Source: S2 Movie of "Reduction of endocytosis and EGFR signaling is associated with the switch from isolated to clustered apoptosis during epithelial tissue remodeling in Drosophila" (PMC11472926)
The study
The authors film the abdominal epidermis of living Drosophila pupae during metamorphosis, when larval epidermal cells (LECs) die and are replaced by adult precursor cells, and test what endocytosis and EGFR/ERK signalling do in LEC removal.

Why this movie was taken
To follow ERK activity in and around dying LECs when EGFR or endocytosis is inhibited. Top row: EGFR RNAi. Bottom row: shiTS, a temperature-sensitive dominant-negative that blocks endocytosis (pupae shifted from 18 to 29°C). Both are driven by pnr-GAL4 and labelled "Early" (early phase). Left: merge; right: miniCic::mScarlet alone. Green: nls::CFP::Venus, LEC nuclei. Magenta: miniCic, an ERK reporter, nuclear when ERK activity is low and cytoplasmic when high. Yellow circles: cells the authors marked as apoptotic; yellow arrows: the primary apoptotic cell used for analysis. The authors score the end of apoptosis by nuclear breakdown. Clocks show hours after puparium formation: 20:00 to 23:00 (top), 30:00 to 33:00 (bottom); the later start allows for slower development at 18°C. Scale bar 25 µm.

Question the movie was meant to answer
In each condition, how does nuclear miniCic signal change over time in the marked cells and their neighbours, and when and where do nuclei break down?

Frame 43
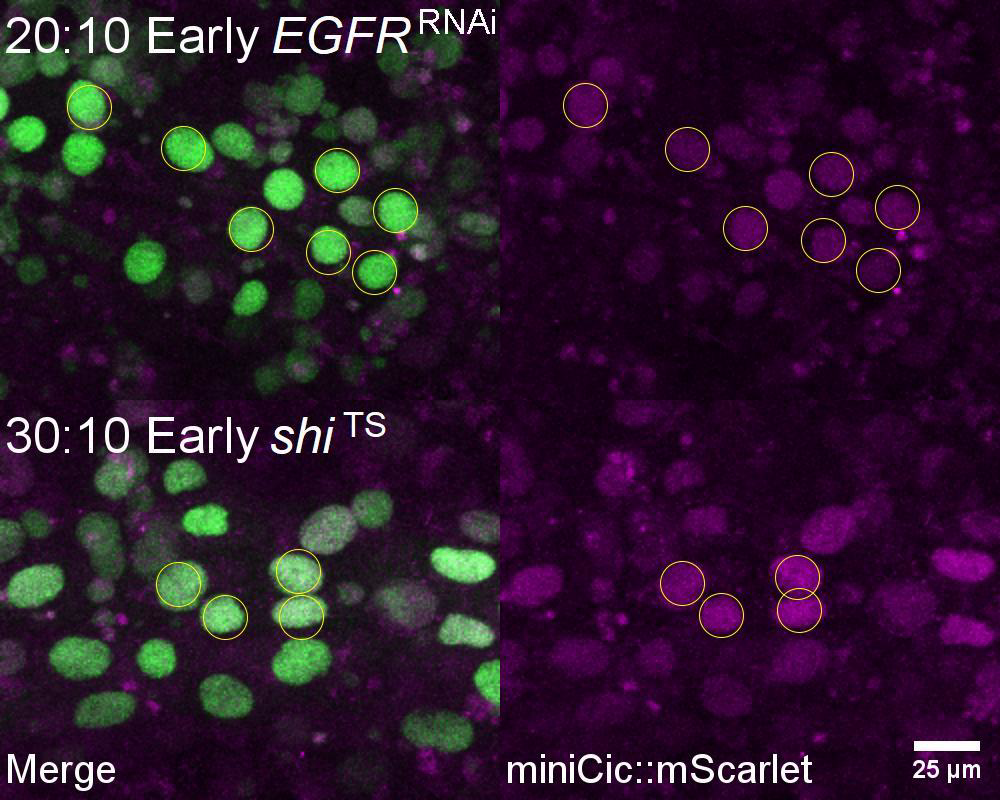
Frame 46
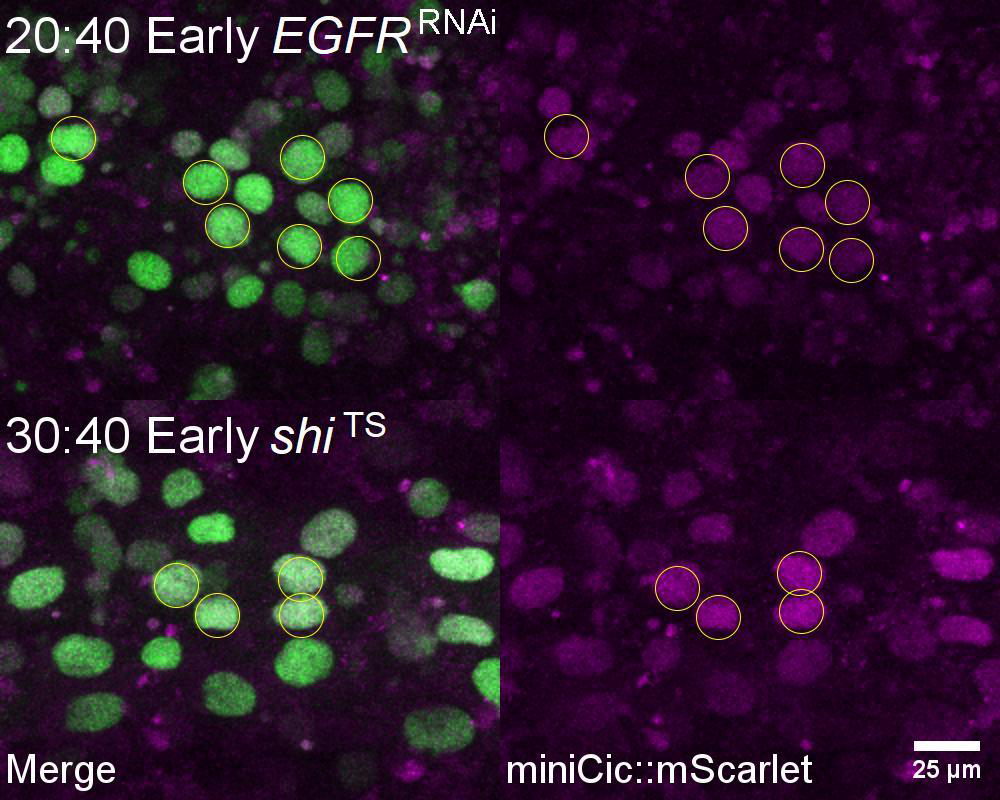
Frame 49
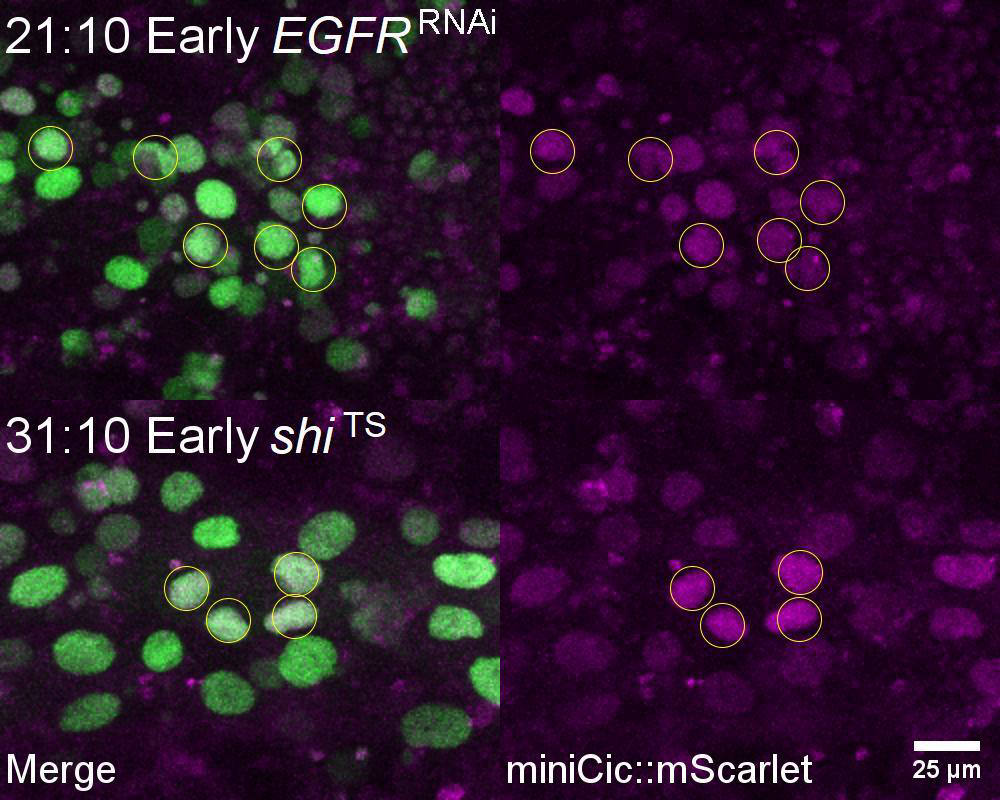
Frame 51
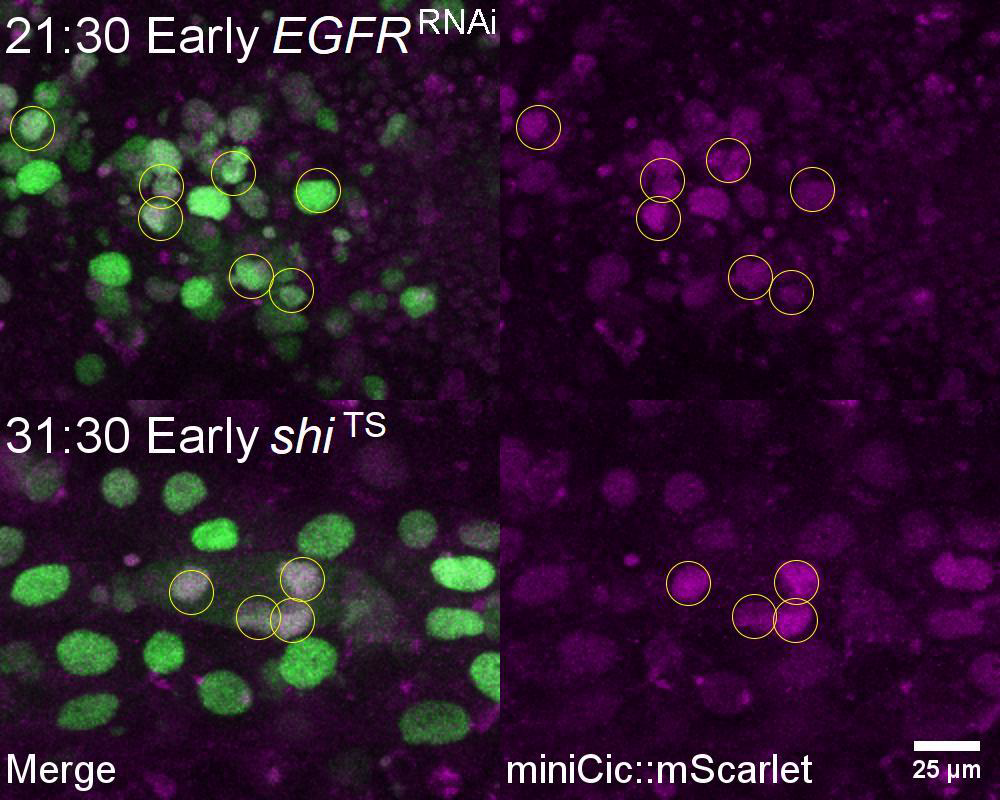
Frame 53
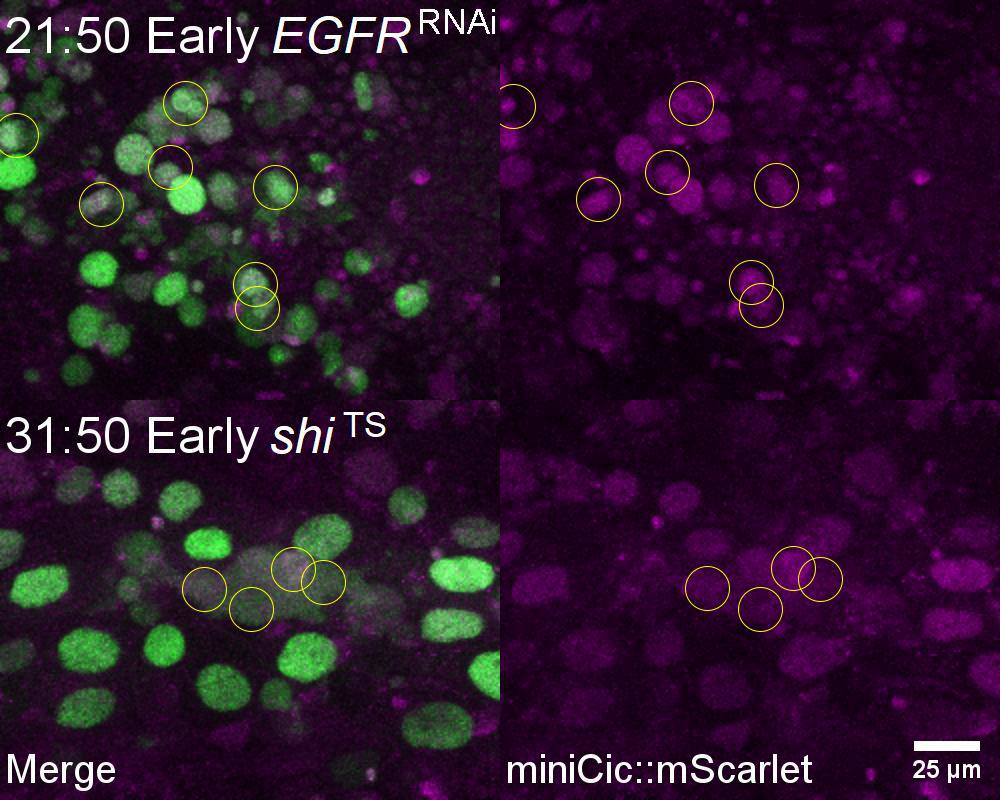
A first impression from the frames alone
An LEC ringed by dying cells outlives them with nuclear miniCic and no visible ERK pulse. Seen: this unmarked nucleus starts between the marked nuclei and is carried along with them. It stays smooth and Venus-bright while the cells around it become lobed, leaky or fragmented (about 20:50 to 21:50), and it can be followed to about 22:20. Its miniCic stays clearly nuclear and looks at least as bright as in several marked cells. Established knowledge: in other epithelia, an ERK pulse after a neighbour's death is thought to protect survivors. Inference: low ERK activity is not sufficient for death here, and a cell touching several deaths can survive at least 30 to 90 min without a detectable pulse. It may escape knockdown, lack the local death cue, or simply be later in the queue. An exception inside a cluster is a good place to look for what decides which cells die.

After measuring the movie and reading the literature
Cell ringed by dying neighbours vanishes shortly afterwards
In fly skin depleted of the EGF receptor, one cell among seven marked dying cells keeps an intact nucleus with no visible protective ERK pulse, but its nucleus is gone about 30 minutes after the others broke down, so it is probably a late death and not an escape.

What cannot be tested comes first: there is no z-stack, caspase sensor or membrane label, so whether this cell touched its dying neighbours, and whether it died, are inferences. It is one cell in one pupa.

In the EGFR RNAi abdomen seven marked larval epidermal cells (LECs) die together. An unmarked nucleus, S, sits among them. The reader proposed that it outlives them with nuclear miniCic and no ERK pulse.

The description holds. S is smooth and bright in 15 of 15 frames from 20:00 to 22:20, while 7 of 7 marked nuclei lose Venus and become uneven. Its miniCic rises from 91 to 122 with no dip above about 4%. In early control, the same kind of measurement finds dips of 33-44% in four cleanly tracked neighbours, so a control-sized pulse is absent.

The survival is short. At 22:20 S is bean-shaped; at 22:30 it is gone. The two bright nuclei left there match two other LECs, not S. I favour late death in the same wave, about 65%. Control LEC nuclei break down in about 10 minutes (S2 Fig), which fits. Against it, S hardly shrank, kept its Venus and left no diffuse phase, so displacement out of the imaged depth remains possible (about 26%).

Two measurements limit any link between miniCic level and fate. S was not clearly the most miniCic-rich cell at the start: relative to Venus, the primary cell exceeds it. And of three bright unmarked LECs lasting to 23:00, two have low miniCic but one, U, beside the cluster, has high, flat miniCic for two hours. The reader's inference that low ERK activity is not sufficient for prompt death therefore gets support from U, not from S. S supports only that a cell amid several deaths can keep an intact nucleus for at least 20-30 minutes without a detectable pulse. Escape from knockdown is unlikely, and 'later in the queue' was one of the reader's own options.

The source paper already contains this. Fig 4C appears to show this cluster with S left outside the outline. Fig 4H plots surviving EGFR RNAi neighbours to one hour after the primary death, rising without a dip. The text reports loss of the pulse and exceptional cluster deaths around 30 minutes late. Fig 3 and S1 Fig show reduced ERK fluctuation and widely varying miniCic in EGFR RNAi LECs. Only the fate of this one nucleus is unreported. That is a detail, not a new phenomenon.

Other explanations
(1) S was displaced out of the imaged depth, extruded or engulfed without nuclear breakdown: about 26%. For: abrupt loss, little shrinkage or leakage, shift of about 33 px and collision with B in the last step. Against: shape change just before loss.
(2) Identity swap, S being one of the two nuclei at 22:30: about 7%. Against: Venus, miniCic and position match L and B.
(3) S escaped knockdown: about 2%. Against: nuclear miniCic as high as in the marked cells, no pulse.
(4) S lies in another layer and did not touch the dying cells: untested, independent of its fate; it is similarly in focus and moves with the group.
(5) Bleaching, display or focus artefact for the absent pulse: under 3%; Venus steady, ring flat, S1 pulses recovered.

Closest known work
Nearest: PMC11472926 (source, opened): same cluster; non-pulsing survivors pooled in Fig 4H, delayed cluster deaths in Fig 4B'. Left as new: only this one cell's fate after 22:00. PMC10108703 (opened, keyword passages): EGFR mutant embryos extrude apoptotic and non-apoptotic cells in cascades; no ERK history of enclosed single cells in the passages read. Abstract only: PMC8590049 (FGF2 from stressed cells protects neighbours via MEK-ERK), PMC11308913 (apoptosis-induced ERK waves, MCF10A), PMC13687027 (heterogeneous caspase thresholds and past sublethal caspase activity bias notum cell fate). Valon 2021 sought by title, not found.

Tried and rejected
My first draft said S had the lowest ERK of its cluster and resembled the dying and not the lasting group; both failed on re-measurement (miniCic/Venus ranks P above S; U lasts with high miniCic). Global-threshold segmentation failed in frames 50-53 and 56; local masks used. Circle linking drifted late. First S1 script crashed and was rerun. Patch correlation for tissue flow was inconsistent and not used. Matching the field to S6 was not attempted.

